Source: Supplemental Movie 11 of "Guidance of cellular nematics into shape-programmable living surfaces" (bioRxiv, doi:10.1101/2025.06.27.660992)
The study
The authors grow layers of elongated NIH-3T3 mouse fibroblasts on adhesive micropatterns that set the direction in which cells align (nematic order) and the positions of topological defects, the points where alignment is locally lost. They measure cell forces and test what the layers do when freed from their substrate.

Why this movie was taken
It is the large version (twice the area) of an elliptical pattern with two defects, for comparison with the smaller one. The layer is detached by digesting the extracellular matrix with collagenase; the matching figure says layers were treated with Blebbistatin, which lowers contractility, beforehand. Single panel, phase contrast, no fluorescent marker; grey levels show cell outlines and texture only. The printed clock runs from 0 to 34 min over 206 frames (about 10 s per frame if evenly spaced); whether 0 is collagenase addition or a later moment is not certain. Scale bar 100 µm. The ellipse is slightly wider than the field of view.

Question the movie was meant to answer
Does the outline, position or form of the cell layer change during detachment, and if so when, where and in which directions?

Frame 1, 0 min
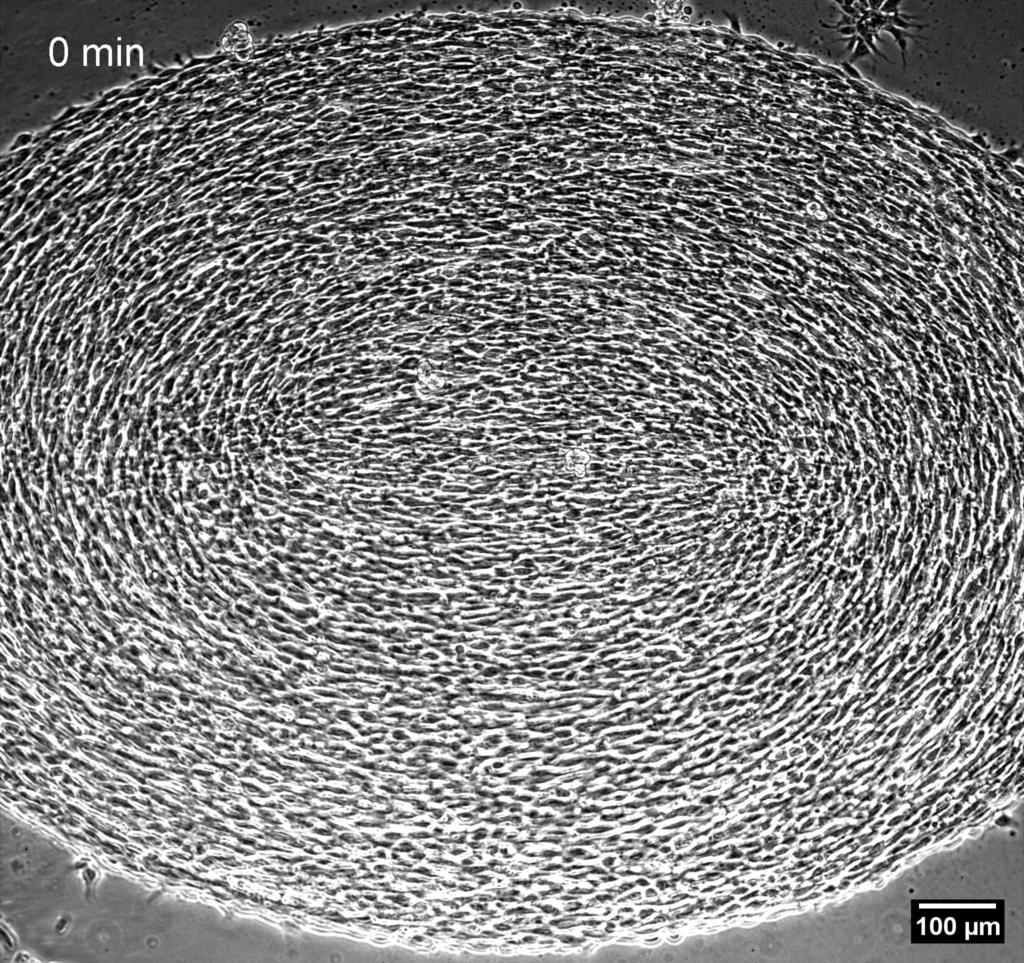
The system is a confluent sheet of NIH-3T3 fibroblasts, contractile spindle-shaped cells that pack side by side and share a local orientation, as rods do in a nematic liquid crystal. Fibroblasts generally pull along their long axis through actomyosin stress fibres. Integrin adhesions pass that pull to the matrix, and cell-cell contacts and cell-deposited matrix pass it to neighbours, so an anchored sheet stores directional tension. Collagenase should cut the matrix anchorage and leave that tension unbalanced. Blebbistatin, which inhibits myosin II, should leave less active tension to drive a shape change, though residual tension and elastic recoil could remain.

The layer is still spread and apparently anchored: it fills an ellipse about 1.25 mm across its short axis, with a smooth, continuous margin and no visible gaps or lifted rim. Cells follow the boundary and run parallel to the long axis between two foci roughly 0.7 mm apart. Around the outer side of each focus they turn through a U, the arrangement of a +1/2 defect, and outlines at the cores look shorter and less ordered. Cells remain elongated in the close-up, so Blebbistatin, if already acting, has not erased their alignment. Phase contrast cannot show tension; any inward or out-of-plane movement after release will be the readout.

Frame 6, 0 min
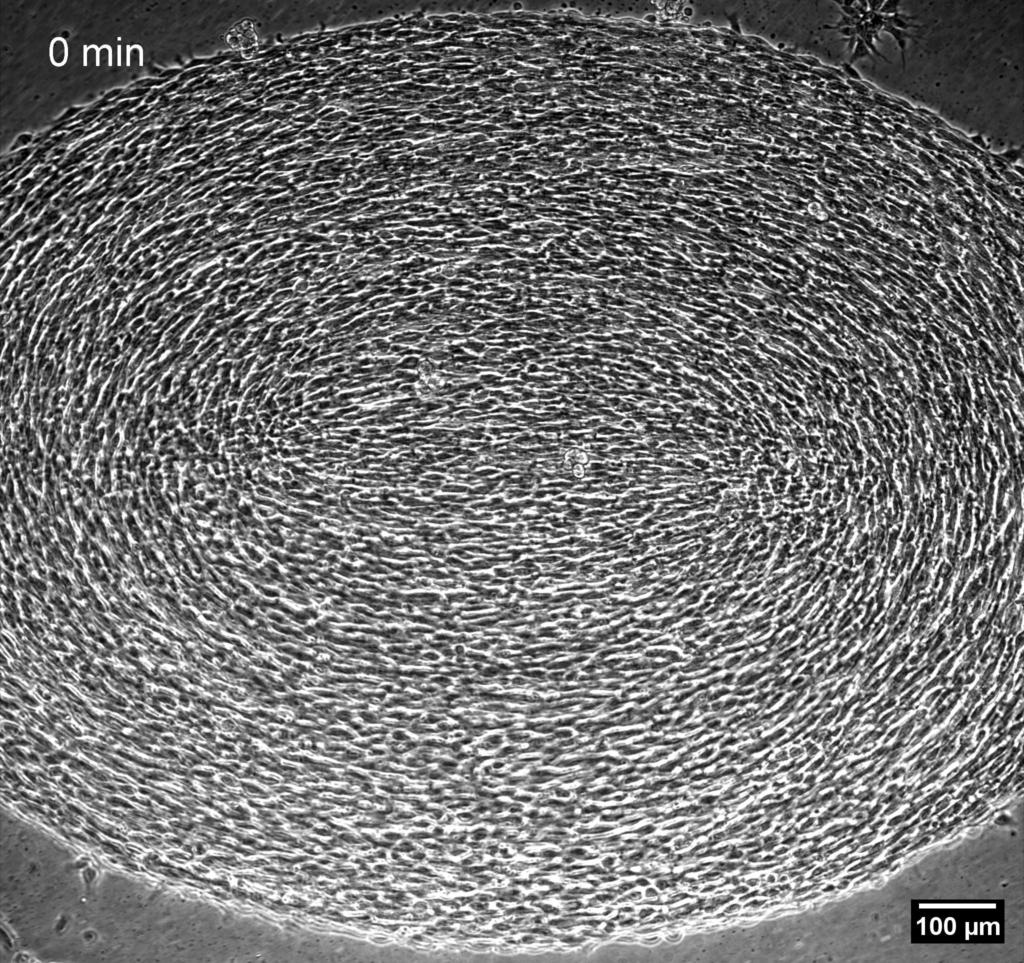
The fibroblast sheet is still held to its pattern at its edge, but the cells around its two defects already move slightly. In these first tens of seconds they slide 3-4 µm outward along the long axis, away from each other, while the middle of the sheet and the flanks stay put. The margin holds all the way round the visible ellipse, no rim lifts or retracts, and the cells keep their elongated form and their U-turns.

A few micrometres in under a minute is fast for fibroblast crawling, so this is probably elastic recoil of the sheet or its support. The direction matters: around +1/2 defects in other contractile cell sheets, cells flow toward the tail of the defect (PMC10019763), which here is inward. Outward sliding is what a fall in myosin pull would give, so Blebbistatin taking hold could explain it, but nothing here reports myosin activity. A changed focus is a weaker explanation, because the shift is confined to the defect regions.

Cell halos soften, but the cell-free surround dims too, so this is more likely illumination or focus than cells flattening.

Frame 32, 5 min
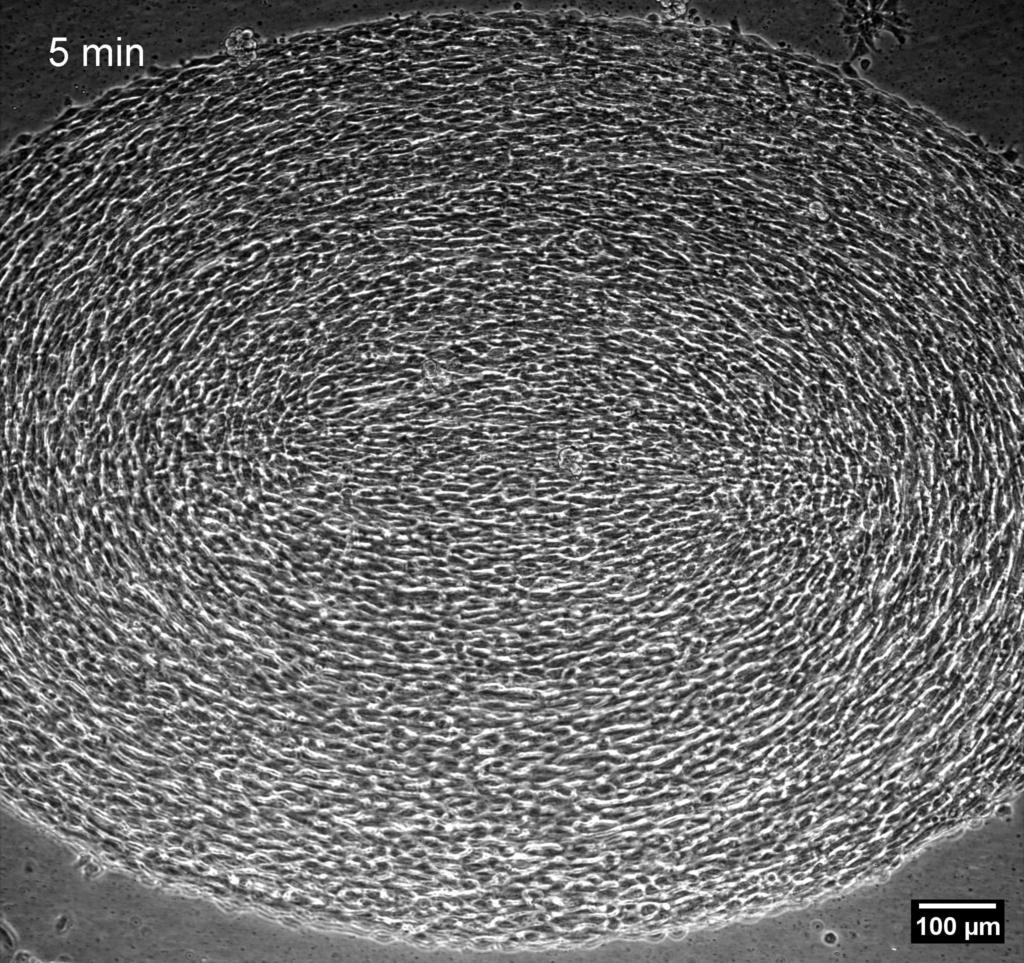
The fibroblast sheet keeps its outline through the first five minutes, but its interior has begun to slide. Cells around both defects first continue outward, 5-8 µm in all by about 1.5 min, then stop, reverse at about 2 min and move inward along the long axis. By 5 min they have passed their starting places by roughly 5-10 µm, the two defect regions approaching each other while the centre and flanks hold still. The tissue closer to the ends follows less, so those ends are probably still anchored.

Inward is the direction in which contractile cells drive a +1/2 defect region, toward its tail. Collagenase has probably weakened the matrix enough for residual tension to drag the tissue where the force imbalance is largest; the first, outward phase still fits a fall in myosin pull or recoil of the support. The margin is displaced by at most a few micrometres and shows no gap or fold.

More cells at the defect cores look short and rounded, and the centres of the U-turns now lie nearly 0.8 mm apart, so the disordered zones have spread outward even as the cells move in. Outside the pattern, the star-shaped cell cluster has blunter, shorter arms, a sign of weakening adhesion where no neighbours hold the cells spread.

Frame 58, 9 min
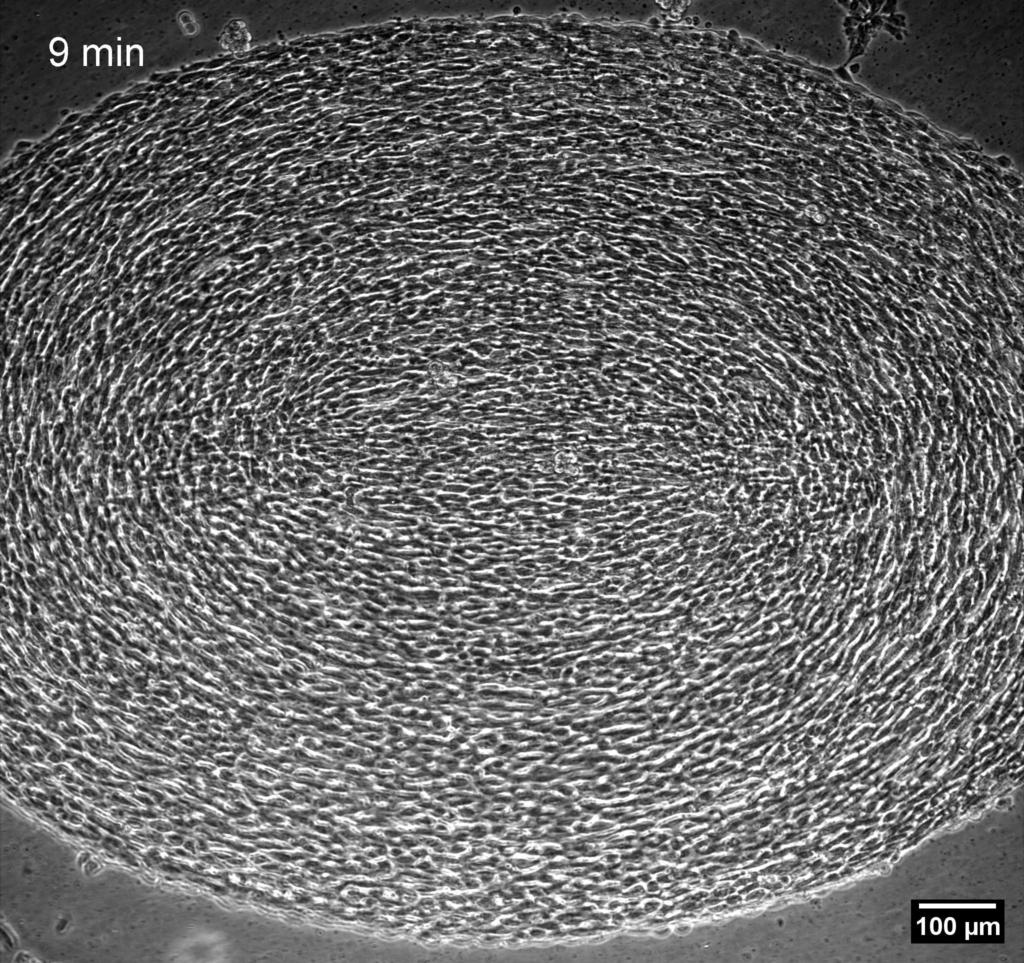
The fibroblast sheet is now sliding inward from its two defect regions, although its outline still looks held. Cells around one defect have moved about 16 µm and those around the other about 24 µm toward the middle since the first minute, so the tissue between them has shortened along its alignment while the centre stands still. Tissue nearer the ends has moved less, which means the cells there are being stretched and their anchorage still resists. Collagenase has probably loosened the sheet under and around the defects first, or the pull is simply strongest there.

The margin has also crept inward by roughly 5-10 µm at both flanks, shortening the short axis by only about 1%; the opposing directions argue against stage drift. The rim stays continuous, without a visible fold or tear. Low myosin activity may be keeping all of this slow.

The U-turns remain, and the centres of the disorder stay nearly 0.8 mm apart, so cells are moving through the pattern of orientation rather than carrying it along. Outside, the star-shaped cluster has narrowed further, with a thin neck toward the rim, which strengthens the case for weakening adhesion. The newly visible drifting bodies could be detached cells or debris.

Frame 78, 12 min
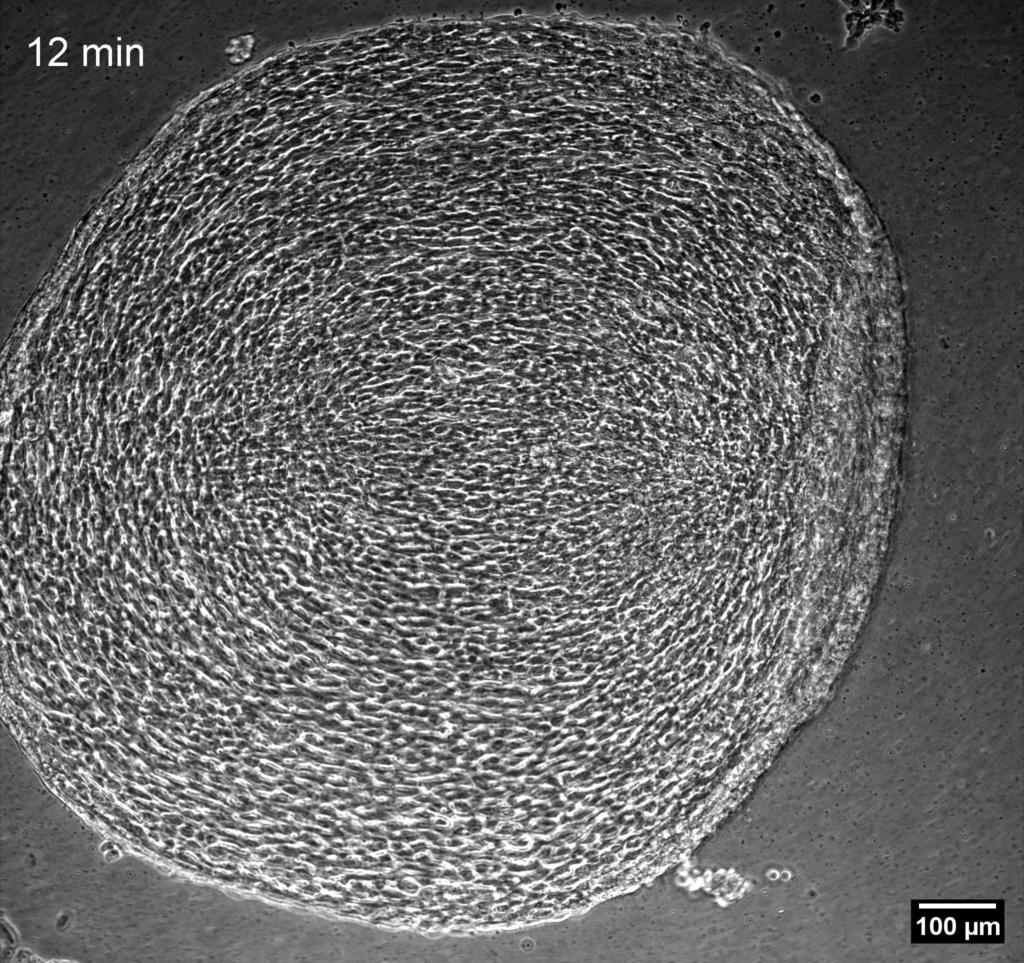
The fibroblast sheet has now let go at its ends and is shortening along its long axis, the direction of alignment in its middle. The slow inward slide around the defects turns into release on one side: between 9 and 11 min the cells at the faster defect go from about 24 to 62 µm of inward travel, and from about 10 min the end beyond it (next to the scale bar) is dragged along. That end then sweeps into view within about a minute, and the opposite end follows roughly a minute and a half later. Length falls to about 1.2 mm while width barely changes, leaving a nearly round outline. Release thus spreads outward from a defect region to the edge, and the earlier creep at the flanks was not where it began.

Collagenase has probably cut enough anchorage for the aligned cells to shorten together, pulling in the cells that wrap around each end. Residual myosin activity or elastic recoil could drive this, so Blebbistatin has not abolished the shape change. Still-attached flanks could also be holding the width.

The cells keep their U-turns, and the defects come closer together, from about 0.77 to 0.66 mm. At the first freed end, cell outlines blur in a band roughly 100 µm wide, probably tissue curling or folding out of plane, though thickening is possible.

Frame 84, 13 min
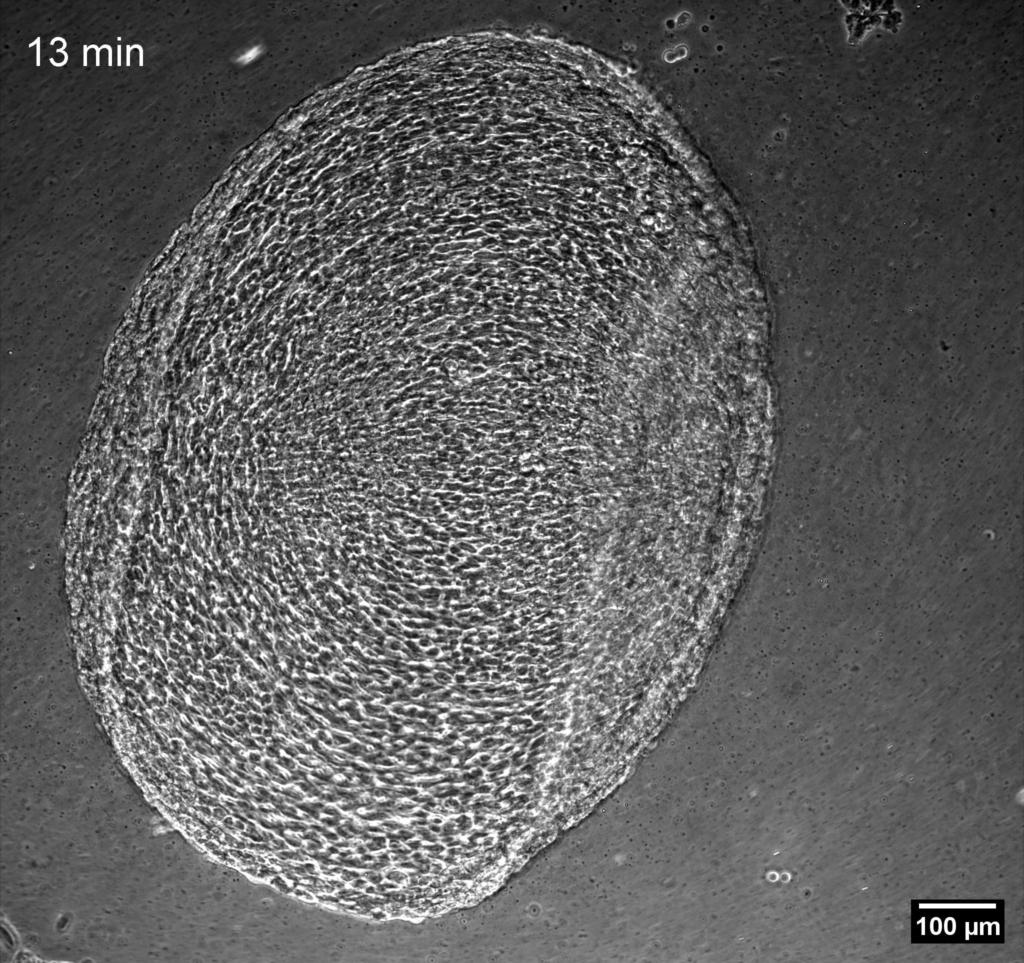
The fibroblast sheet keeps shortening along its original long axis, and its outline has now inverted: the former short axis is the longer one, slightly tilted. Projected length falls from about 1.2 to 0.92 mm in roughly a minute, at a steady pace with no sign of slowing, while width loses only about 3%. Both ends move inward, the first-freed end further.

Part of this loss is folding. At that end the disordered band has widened to nearly 200 µm, with a sharp inner border and what look like superimposed cell textures, so a flap of sheet probably lies over or under its neighbour; this favours folding over simple thickening. A narrower band has formed at the opposite end. The centre shortens too: two landmarks there come closer along the alignment axis but not across it, and the cells look less elongated. Directional tension or recoil within aligned cells probably drives this, although flank adhesion could still limit narrowing. The visible U-turns persist, but the band now encroaches on one defect.

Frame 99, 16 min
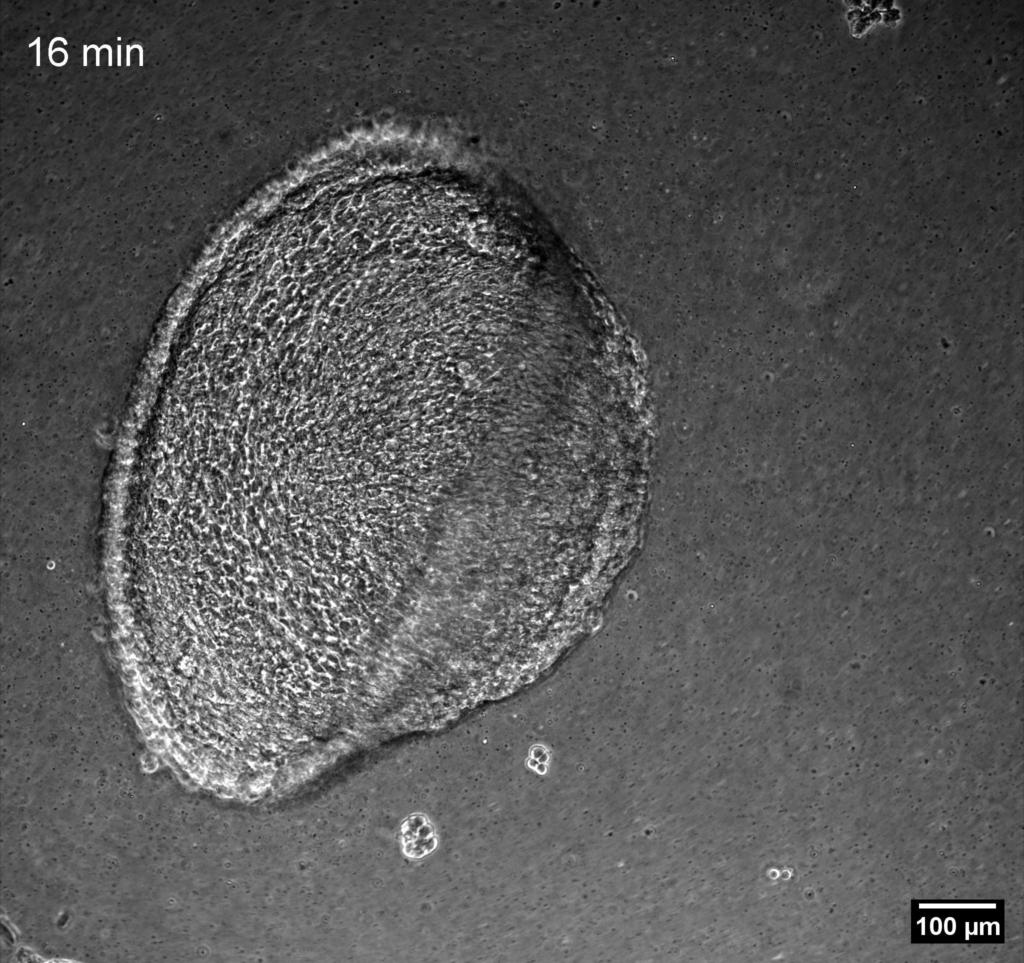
The fibroblast sheet has now let its flanks go too, so it contracts in both directions. The former short axis falls from about 1.2 to 0.93 mm and the former long axis from 0.92 to 0.73 mm, roughly a fifth to a quarter each, and the projected area falls by more than 40%. Long-axis shortening slows first while the flanks keep moving in steadily. Flank adhesion may therefore have helped to hold the width earlier, besides the direction of cell alignment.

The sheet is also leaving the plane. Its flanks and the later-freed end acquire a thick, defocused rim, and that end almost stops moving. In the smaller version of this pattern, labelled nuclei disappear from the substrate plane where such a ring forms, so the rim here probably stands up from the substrate and the flat sheet is becoming a bowl. The first-freed end keeps advancing, with its folded band covering about a third of the sheet; the margin becomes concave where the fold meets one flank.

Cell outlines look shorter and more polygonal, consistent with recoil or residual contraction, though tilt would also foreshorten them. One U-turn remains recognisable; the other is obscured by the fold.

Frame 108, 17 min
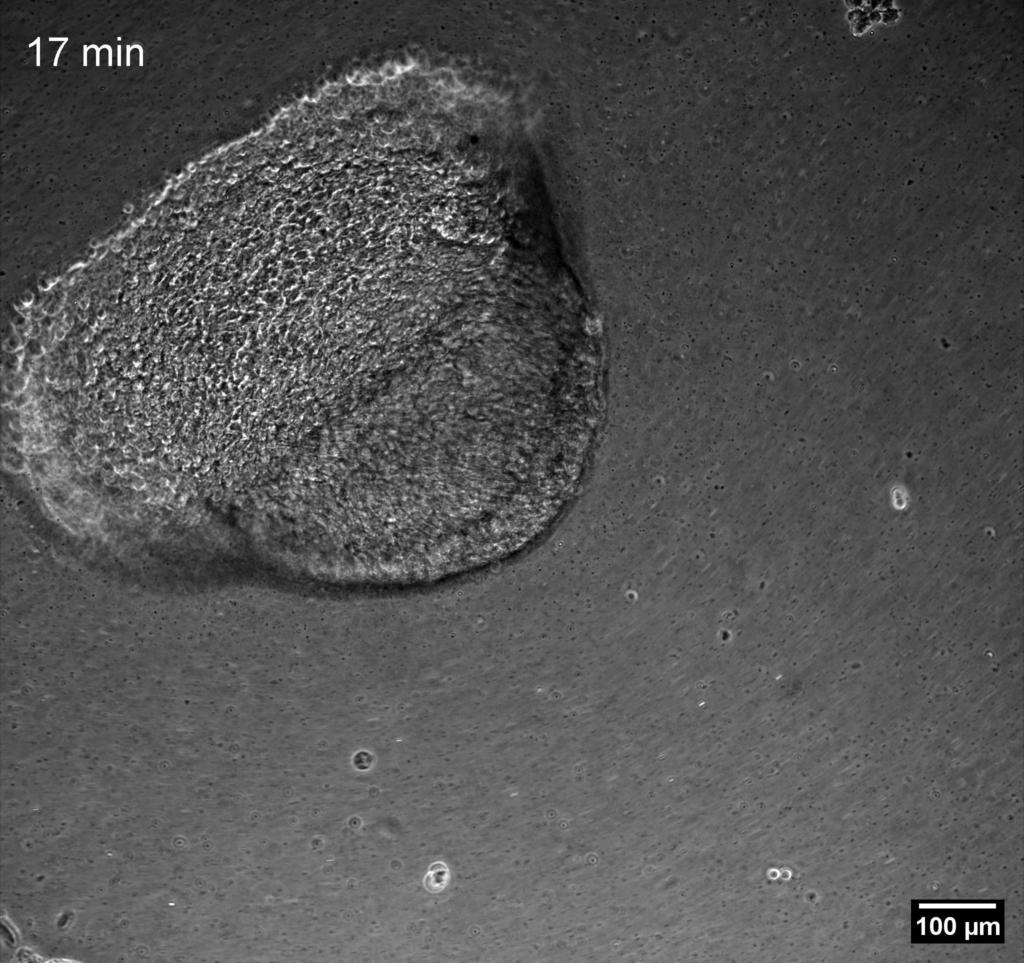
The fibroblast sheet is still changing shape while it swings: it bends about a held flank rather than turning as one body. Over about a minute and a half the opposite flank sweeps in by roughly 0.3 mm and the middle of the sheet turns by about 10°, but tissue near the other flank hardly moves or rotates. The projected area drops by nearly a fifth, so contraction and tilting out of the plane continue alongside the displacement. A last matrix tether probably holds the still flank. Medium flow could push the free side, since loose bodies drift past; uneven internal tension could also fold it over.

The outline turns from oval to a rounded triangle, its longest span falling from about 0.95 to 0.85 mm, though one corner touches the edge of view. At the later-freed end and both flanks the narrow rim broadens and single rounded cells become visible, while dark, defocused edges appear along the swinging flank and beside the fold, as expected if the walls of a bowl are steepening. The folded end persists, its junction with the swinging flank sharpening into a notch. Cells look rounder and the last U-turn is no longer readable, through shortening, tilt or both. Cell-cell cohesion survives: no tear appears.

